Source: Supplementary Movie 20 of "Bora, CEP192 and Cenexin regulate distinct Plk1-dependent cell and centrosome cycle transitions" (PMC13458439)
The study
The authors work in cultured human hTERT-RPE1 cells. They deplete, singly or together, three proteins thought to activate the kinase Plk1 (cytoplasmic Bora and the centrosomal proteins Cep192 and Cenexin), and ask how each loss affects steps of the cell and centrosome cycles.

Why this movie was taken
It belongs to a series timing S and G2 phases in live cells. Here cells with endogenously tagged mRuby-PCNA were treated with Cep192 siRNA and filmed in G2. PCNA marks the cell-cycle stage: low and diffuse in the nucleus in G1, punctate in S, brighter and more uniform in G2, and diffuse or largely excluded from condensed chromosomes in mitosis. SiR-tubulin (microtubules) and SPY505-DNA were also added. The colour key is not given; red is probably PCNA and green probably microtubules. Single panel, several cells in view; the paper does not say which one is followed. One image every 10 min, clock in h:min from 00:00 to 04:30. Scale bar 5 µm.

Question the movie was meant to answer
How does a cell depleted of Cep192 progress through G2 phase, and how long does that take?

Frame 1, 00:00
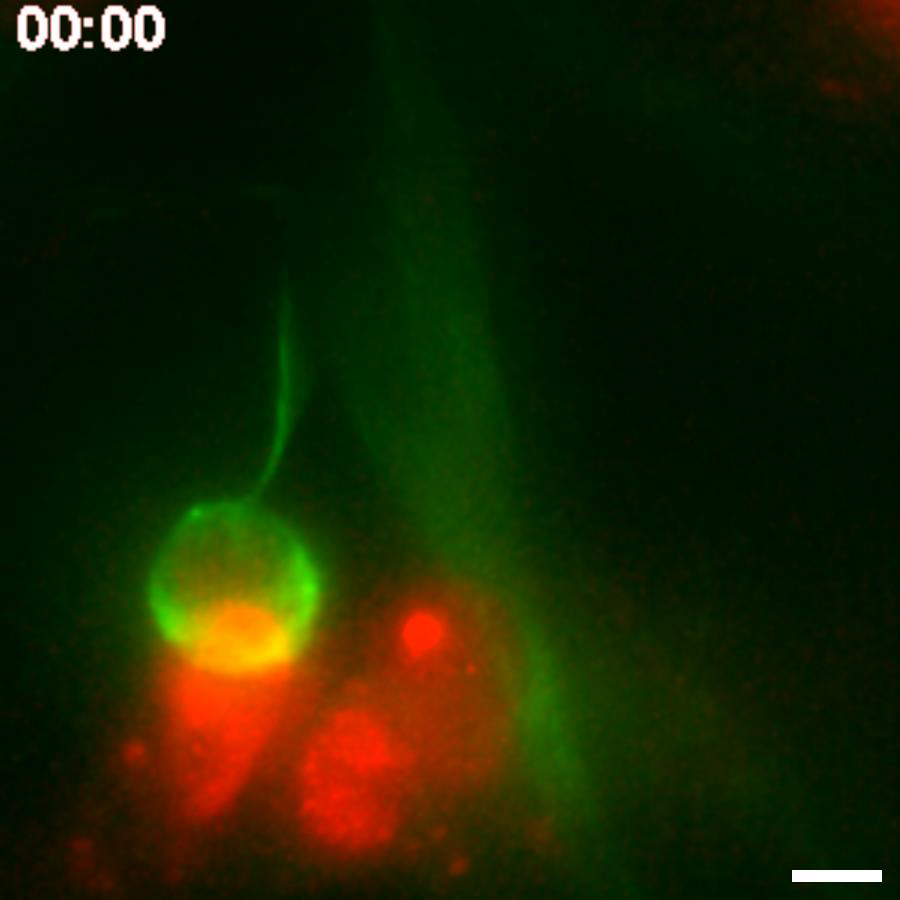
These are RPE1 cells approaching mitosis with little Cep192, a centrosomal scaffold. In other work, Cep192 recruits Aurora A and Plk1 to centrosomes, helping them mature, gather γ-tubulin and separate. Bora activates Plk1 through Aurora A in the cytoplasm, and rising Plk1 activity promotes Cdk1 activation and mitotic entry. The experiment asks whether losing the centrosomal route slows G2. Tagged PCNA, the DNA polymerase clamp, serves as the clock: its replication foci disappear when S phase ends, and it disperses once the nuclear envelope breaks down.

No cell shows a recognisable bipolar spindle yet. One compact, rounded cell holds its microtubules in a peripheral shell, with a thin microtubule-filled process about 11 µm long still extending from it, probably a remnant of a more spread shape. The PCNA-rich region at one side of it continues past the cell's edge, so it is probably a neighbour's nucleus overlapping it, and the rounded cell shows no clear nucleus of its own. A small bright spot on the shell could be a centrosome or just a bundle. Rounding alone does not prove mitosis; poor adhesion or stress could also cause it. A nearby nucleus has broad, somewhat uneven PCNA, compatible with late S or G2. Beside it, next to long interphase-like microtubule arrays, a fainter nucleus carries one intense PCNA spot within its outline, possibly a late replication focus.

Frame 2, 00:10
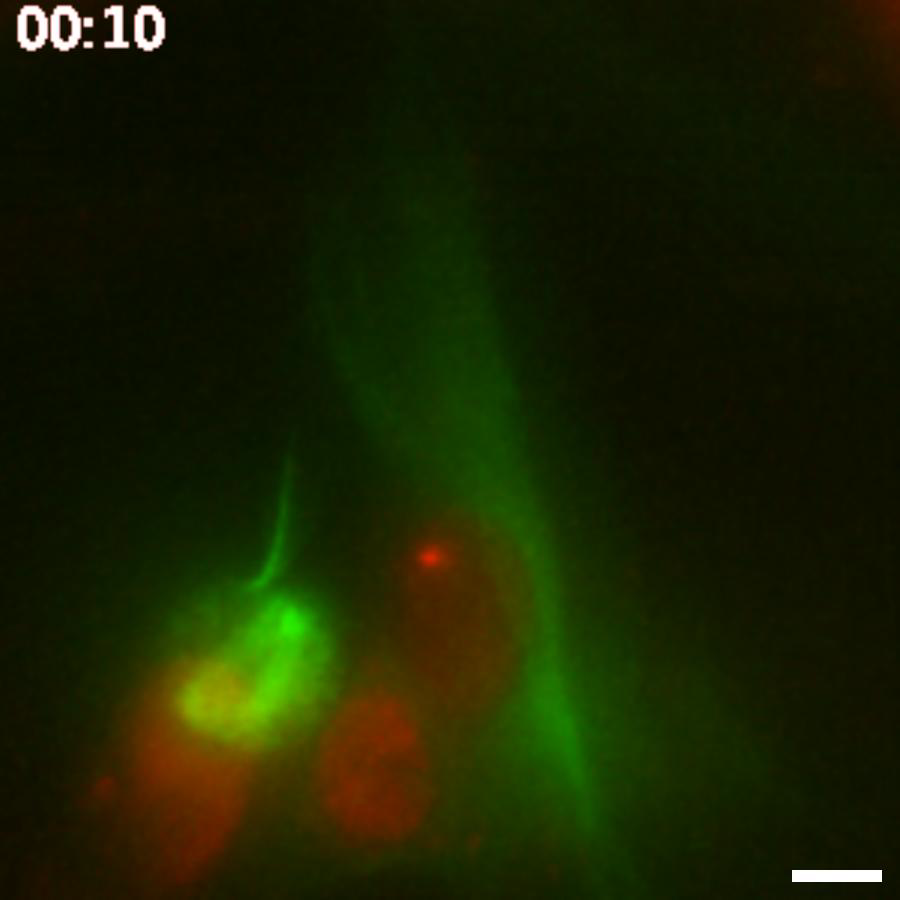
The rounded cell is still retracting and rearranging its microtubules, but it has not built a recognisable bipolar spindle. In ten minutes its body has shifted toward the neighbouring PCNA-positive cells and its microtubule-filled process has shortened by roughly a third, from about 11 to 7 µm, as expected if a last adhesion is being withdrawn. Its microtubules now form a dense, curved mass with one bright focus, partly wrapping a PCNA-positive region. The focus could be a centrosome, perhaps a pair not yet separated, or simply bundled polymer displaced by a nucleus. A different focal level through this round cell could also account for much of the lost shell.

The neighbouring nucleus keeps its PCNA within a clear oval boundary without obvious bright replication foci, so it fits G2 better than active S phase and shows no envelope breakdown. All nuclei look dimmer than at 00:00, but the first image is displayed at much higher contrast, so this reports neither PCNA loss nor a cell-cycle change. The fainter nucleus moves about 4 µm along its cell's microtubules and the intense PCNA spot moves with it, keeping its place near the nuclear margin, so the spot probably belongs to this nucleus.

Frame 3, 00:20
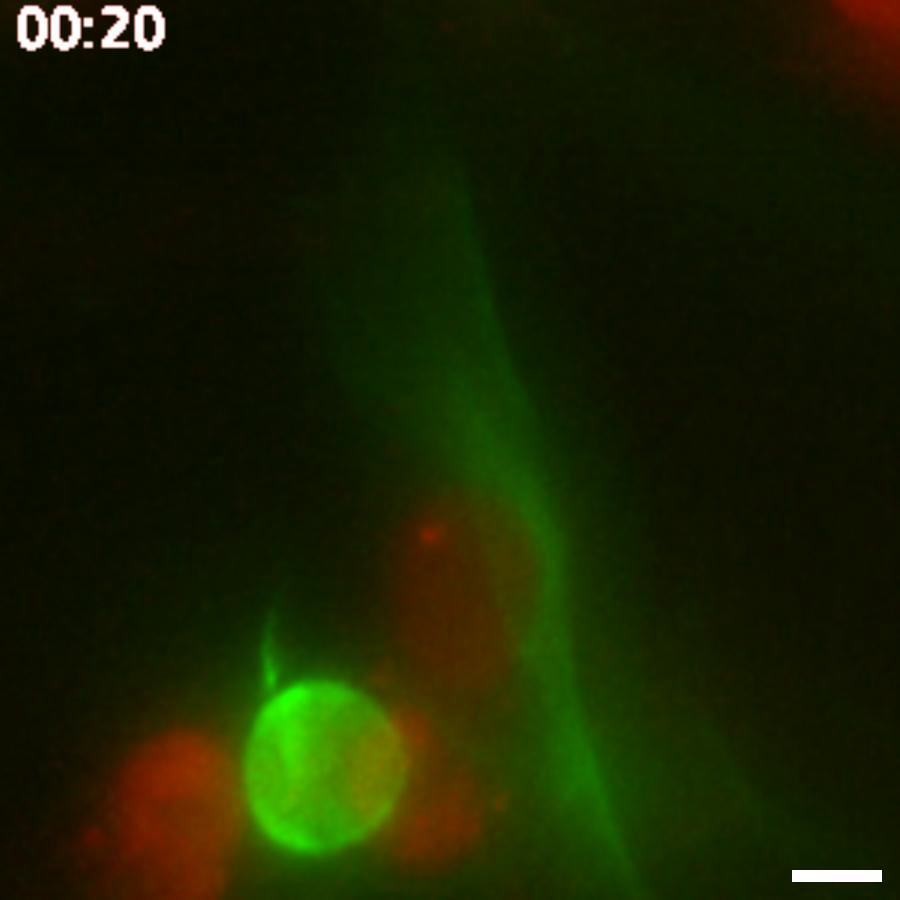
The rounded cell travels rather than divides: it moves about 7 µm in ten minutes, on to the neighbouring PCNA-positive nucleus, and its trailing process shortens to roughly half. That suggests a loosely attached cell sliding over its neighbours, perhaps with actomyosin pulling in the tail. Its microtubules again form a smooth peripheral shell with one broad internal band, so the shell's earlier loss was probably focus, and the former bright focus now looks less like a centrosome. No spindle is visible. The cell is about 10 µm across, scarcely larger than adjacent nuclei and small for a mitotic RPE1 cell, which favours a poorly adherent or dying cell, or a fragment.

The PCNA signal within its outline now comes from the newly overlain neighbour, while the nucleus it covered before is exposed beside it, so the rounded cell still shows no nucleus of its own. The neighbouring nuclei stay PCNA-positive, giving no evidence of mitotic entry. The small PCNA spot stays in place within its faint nucleus as that nucleus moves, but loses more than half of its contrast, as a last replication focus would when it finishes.

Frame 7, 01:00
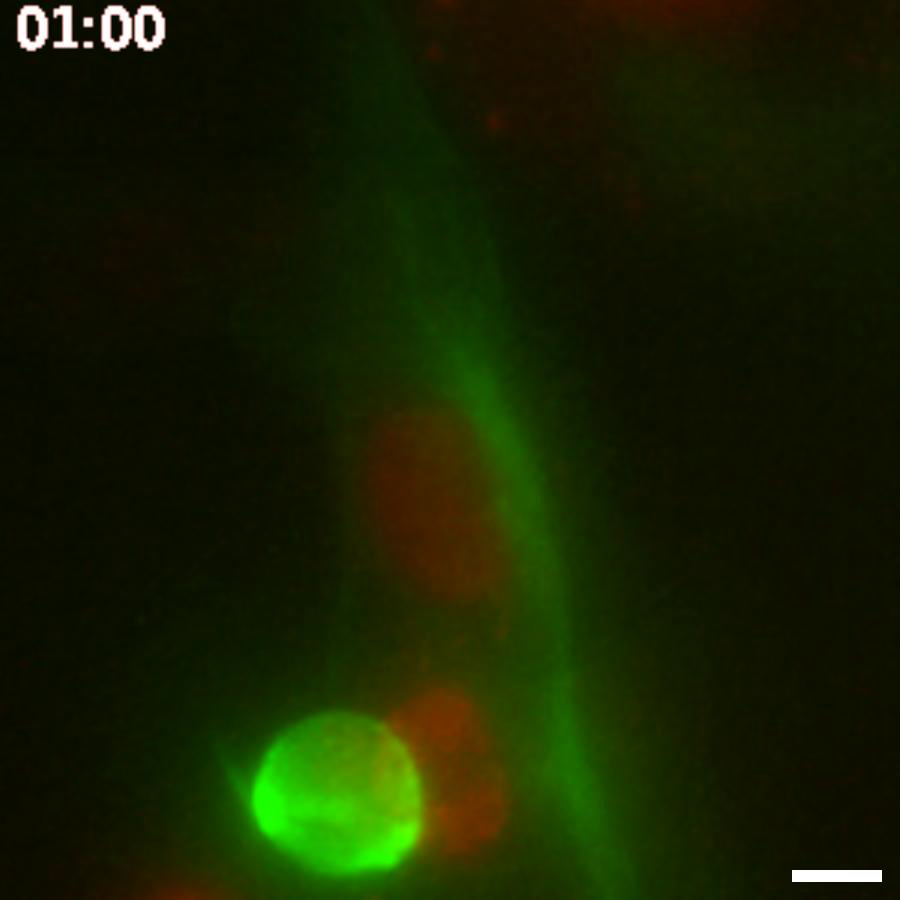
No cell enters mitosis over these 40 minutes: the visible nuclei still hold PCNA, and no bipolar spindle appears. The rounded cell has almost stopped travelling, moving only about 2 µm, but it turns against its neighbour. Its thin process and the dense microtubules at its base swing together round the side, so the process probably carries bundles continuous with the cortical array. A broad band crosses the cell at the end, without the two focused poles of a spindle.

The faint nucleus beside the long microtubule arrays advances about 5 µm along them, probably as its cell migrates. Its PCNA spot is only a trace at 00:30, is gone by 00:40 and does not return, leaving PCNA even. In this cell type, tagged PCNA foci become largest and brightest at the end of S phase before PCNA turns uniform (PMC5464964), so this nucleus has probably just passed from S into G2. A shift out of focus could also hide the spot, although the nuclear outline stays clear. The nucleus beside the rounded cell is a single body crossed by a PCNA-poor band, probably nucleolar, which makes it look lobed where the rounded cell covers it.

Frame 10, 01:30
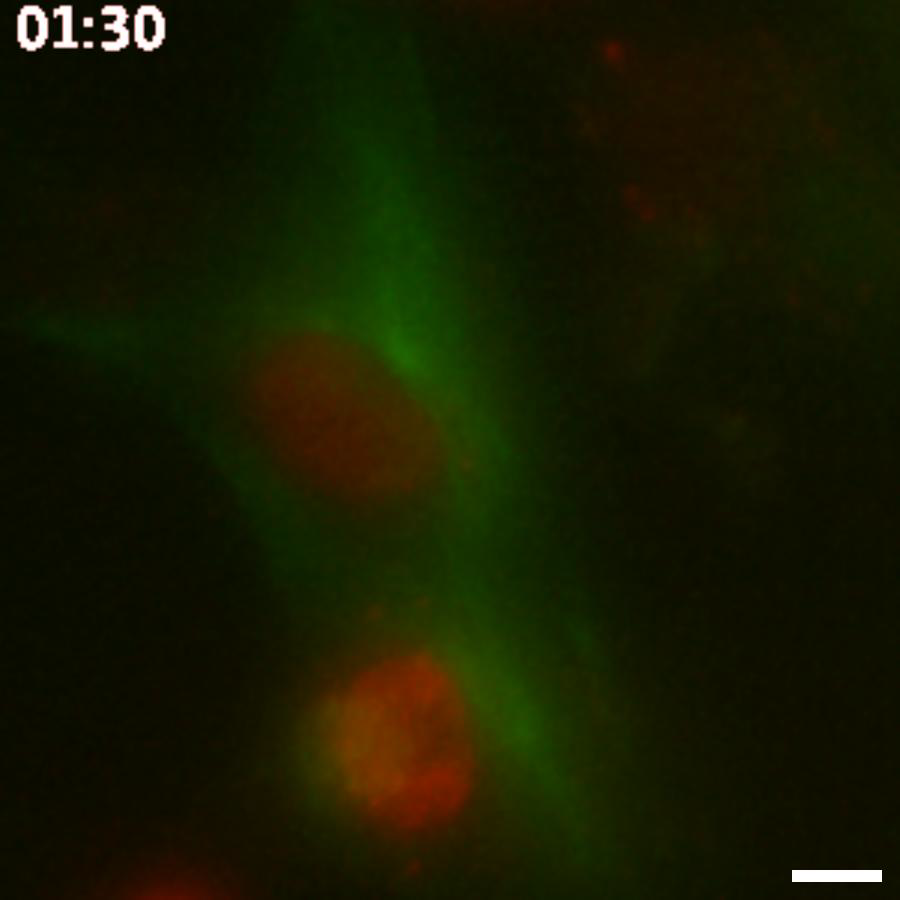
The rounded cell most likely dies or breaks apart rather than dividing. Within the first ten minutes its intense microtubule shell disappears, leaving a dim, smaller body and a stranded piece of microtubule-filled process that fades over the next 20 minutes. Membrane rupture would dilute tubulin and let calcium in, which breaks microtubules down quickly; detachment of the cell, leaving debris, is the main alternative. The remnant stays against the neighbouring nucleus and partly overlies it.

That nucleus keeps a single rounded outline. Its PCNA is excluded from darker patches, possibly nucleoli, without clear replication foci, so G2 is plausible.

The cell with the fainter nucleus keeps migrating: its nucleus moves about 7 µm and turns, while a new microtubule-containing process extends from its leading side. Its microtubules gather beside the nucleus, perhaps near the centrosome, in an interphase array. Both nuclei remain intact, so there is still no mitotic entry.

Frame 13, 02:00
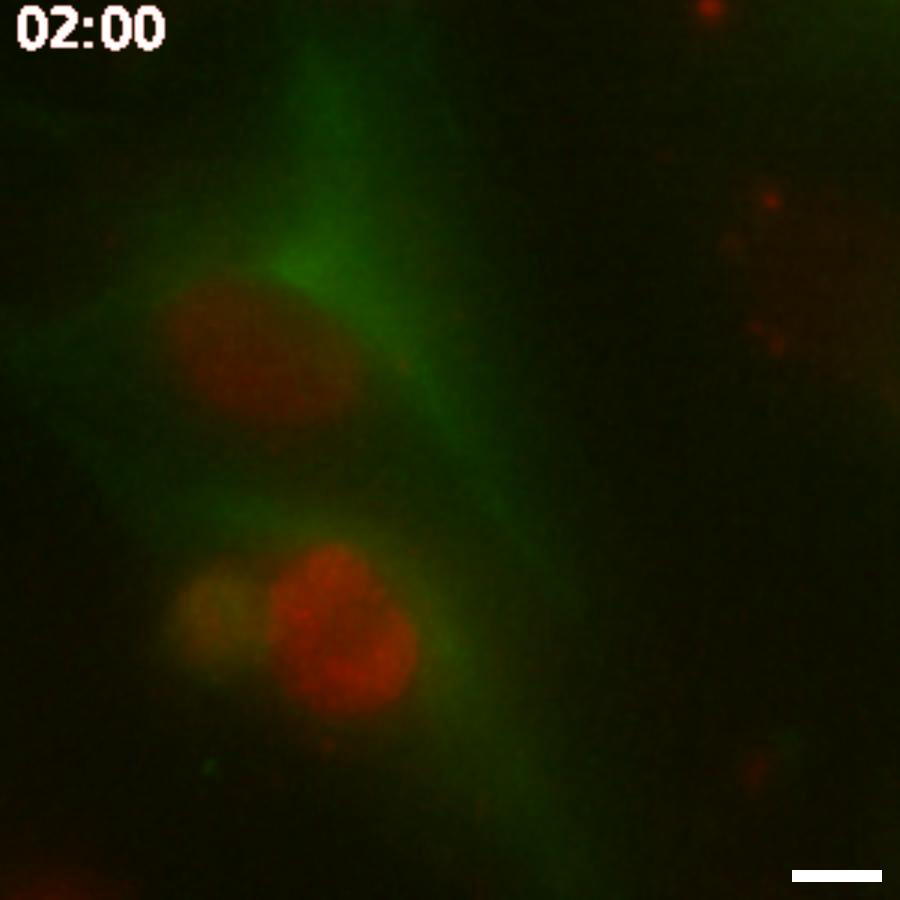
The brighter PCNA nucleus remains in interphase, most likely G2, and is now seen clearly because the dying cell's remnant has slid off it. The remnant, a smooth body about 6 µm across, moves roughly 3 µm relative to the nucleus, mostly within the first 20 minutes, and shows no microtubule shell or process regrowing. This supports death or fragmentation over temporary rounding. The uncovered nucleus keeps a sharp edge and finely mottled PCNA around a darker centre, probably a nucleolus, so its envelope is intact. A few late replication foci cannot be excluded.

The other cell keeps migrating. Its nucleus moves about 6 µm and swings round, while microtubules stay concentrated at one nuclear margin, consistent with an interphase centrosome there. The bright nucleus travels the same way, perhaps carried by contact or moving itself; field drift may contribute, though a cell farther off moves oppositely.

The fainter nucleus keeps low, even PCNA and no focus returns. That level alone would fit G1 or G2, but having lost a bright PCNA spot at 00:30–00:40, it is more probably in early G2.

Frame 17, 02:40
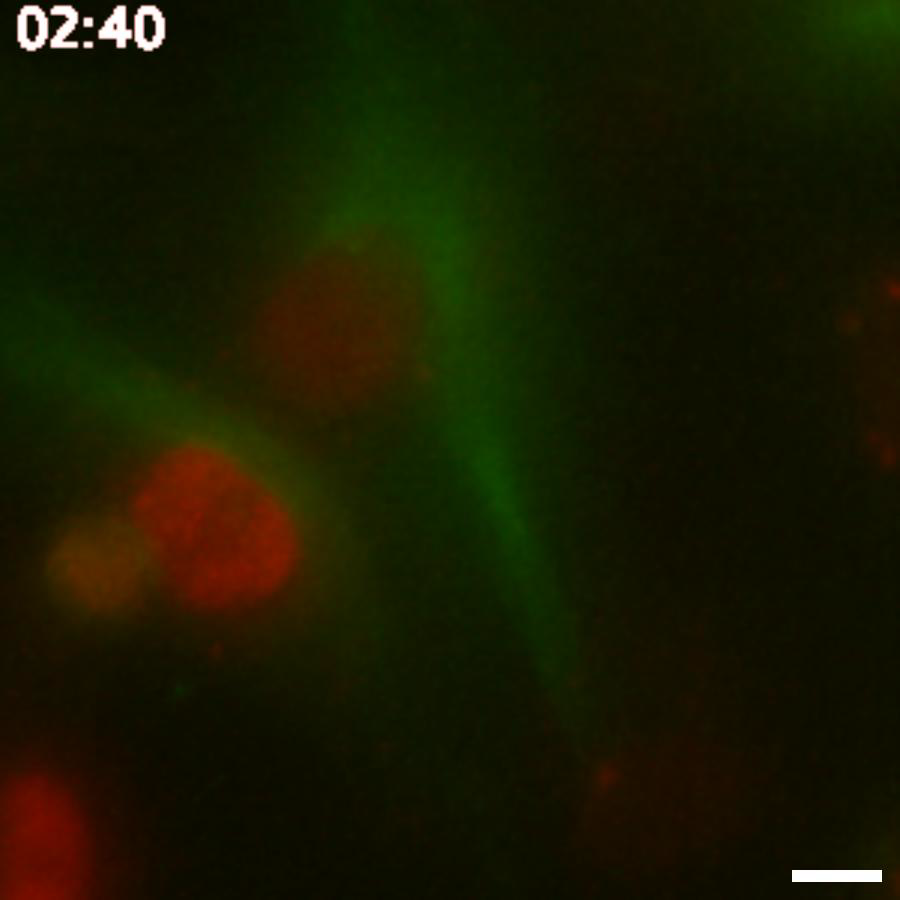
The brighter-PCNA cell repolarizes and migrates while remaining in interphase, most probably G2. Its trailing microtubule process disappears over about 20 minutes as a microtubule-rich extension strengthens on the opposite side. Its nucleus then follows, speeding up to cover roughly 9 µm in all, likely through actomyosin contraction and microtubule motors. The neighbouring nucleus moves the opposite way, so this cell was probably not simply being carried by contact. PCNA stays inside a sharp nuclear boundary around a darker band, probably nucleolar, so the nuclear envelope is intact and any G2 phase continues.

The dying remnant travels with this cell, suggesting it is stuck to it or engulfed. It briefly resolves into a denser PCNA-channel part and a tubulin-richer part, consistent with fragmentation.

The fainter nucleus rounds in outline as its cell's microtubules align into a long, tapering process along one side. With no pair of spindle poles, that is interphase migration. A third PCNA-bright nucleus enters nearby.

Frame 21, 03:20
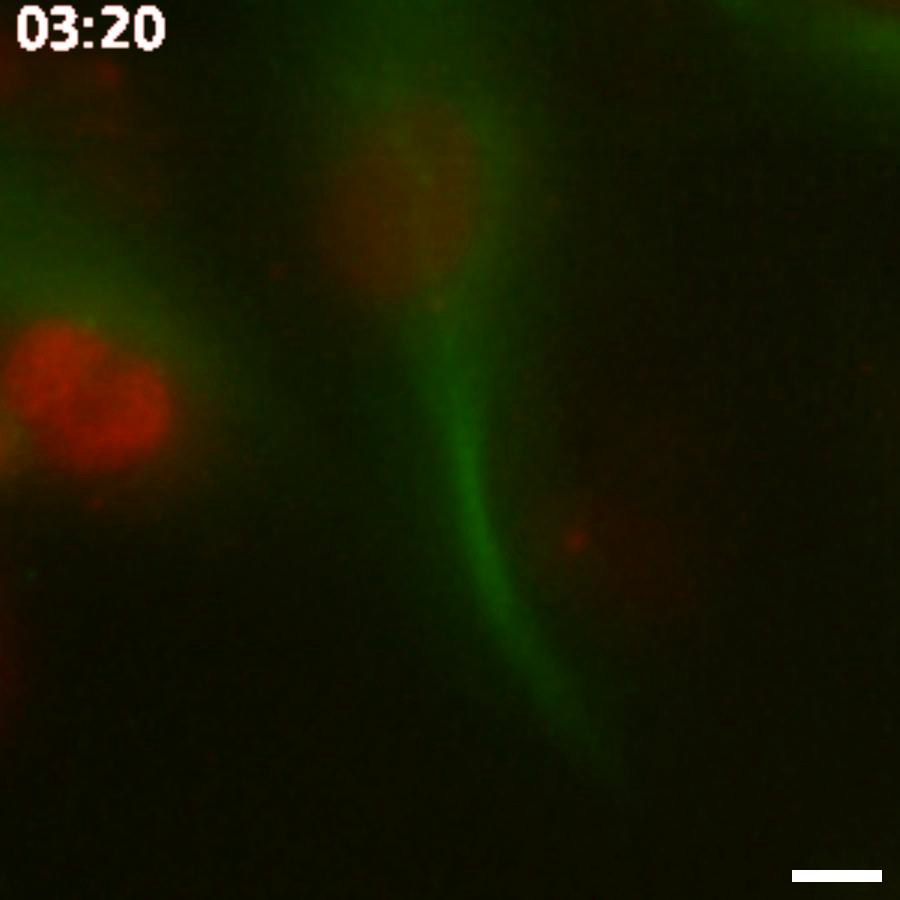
The brighter-PCNA cell stays in interphase, most likely G2, and keeps migrating. Its nucleus covers about 10 µm, at roughly 3 µm per ten minutes before slowing in the last step. From 03:00 the nucleus indents on the side facing its microtubules, becoming kidney-shaped by 03:20. Microtubule and actomyosin forces on the envelope probably fold it; prophase microtubules can also do this, but PCNA remains confined and no condensed chromosomes or paired asters appear. A faint tubulin spot near the notch could be the centrosome. The dying remnant still travels with this nucleus, as expected if attached or engulfed.

The fainter nucleus moves about 8 µm while the tip of its cell's process stays nearly in place. The process therefore lengthens, narrows and becomes more intensely tubulin-labelled, consistent with an adhesive tail stretched around bundled microtubules. Most nuclei share a direction, so drift may contribute, but the anchored tail argues against drift alone.

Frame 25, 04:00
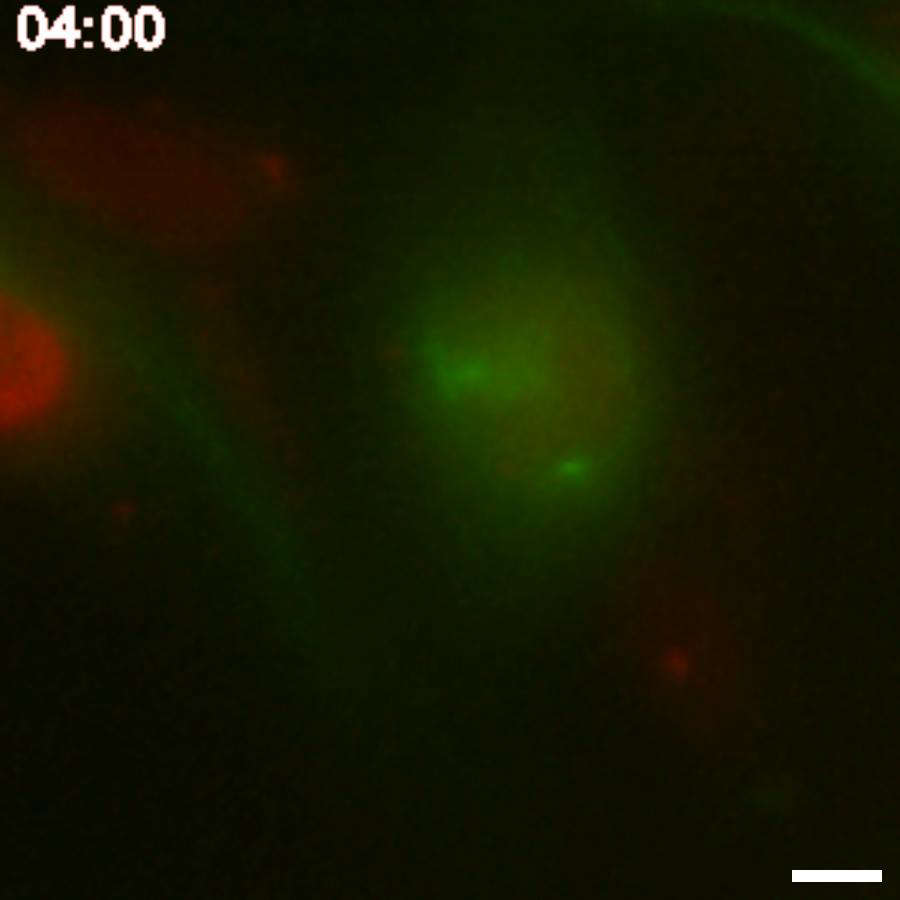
The cell with the fainter nucleus now enters mitosis, making it probably the cell being timed. Until 03:50 its nucleus stays bounded, moving back about 5 µm toward the long process while the microtubule bundle there broadens and dims, and a tubulin focus brightens over the nucleus. Within the next ten minutes the cell rounds, the process is lost, and two bright tubulin foci appear about 8 µm apart. Cdk1 activation probably drives this switch, dismantling interphase arrays and loosening adhesions while centrosomes nucleate more microtubules.

The foci are probably separated centrosomes, one compact and one broader, though tilt could explain the difference. PCNA loses its sharp nuclear edge, suggesting late prophase or prometaphase, but a faint patch remains, so envelope breakdown is not certain.

Mitotic entry shows that this cell had been in G2. If the spot that vanished between 00:30 and 00:40 was its last replication focus, G2 has lasted 3 h 10–30 min up to rounding. Reduced Cep192 therefore did not block entry here. A control cell in the study's matching film takes about 4 h from its last foci to envelope breakdown, so this cell shows no sign of delay, though one cell of each proves little. The brighter-PCNA nucleus stays intact as it leaves view.

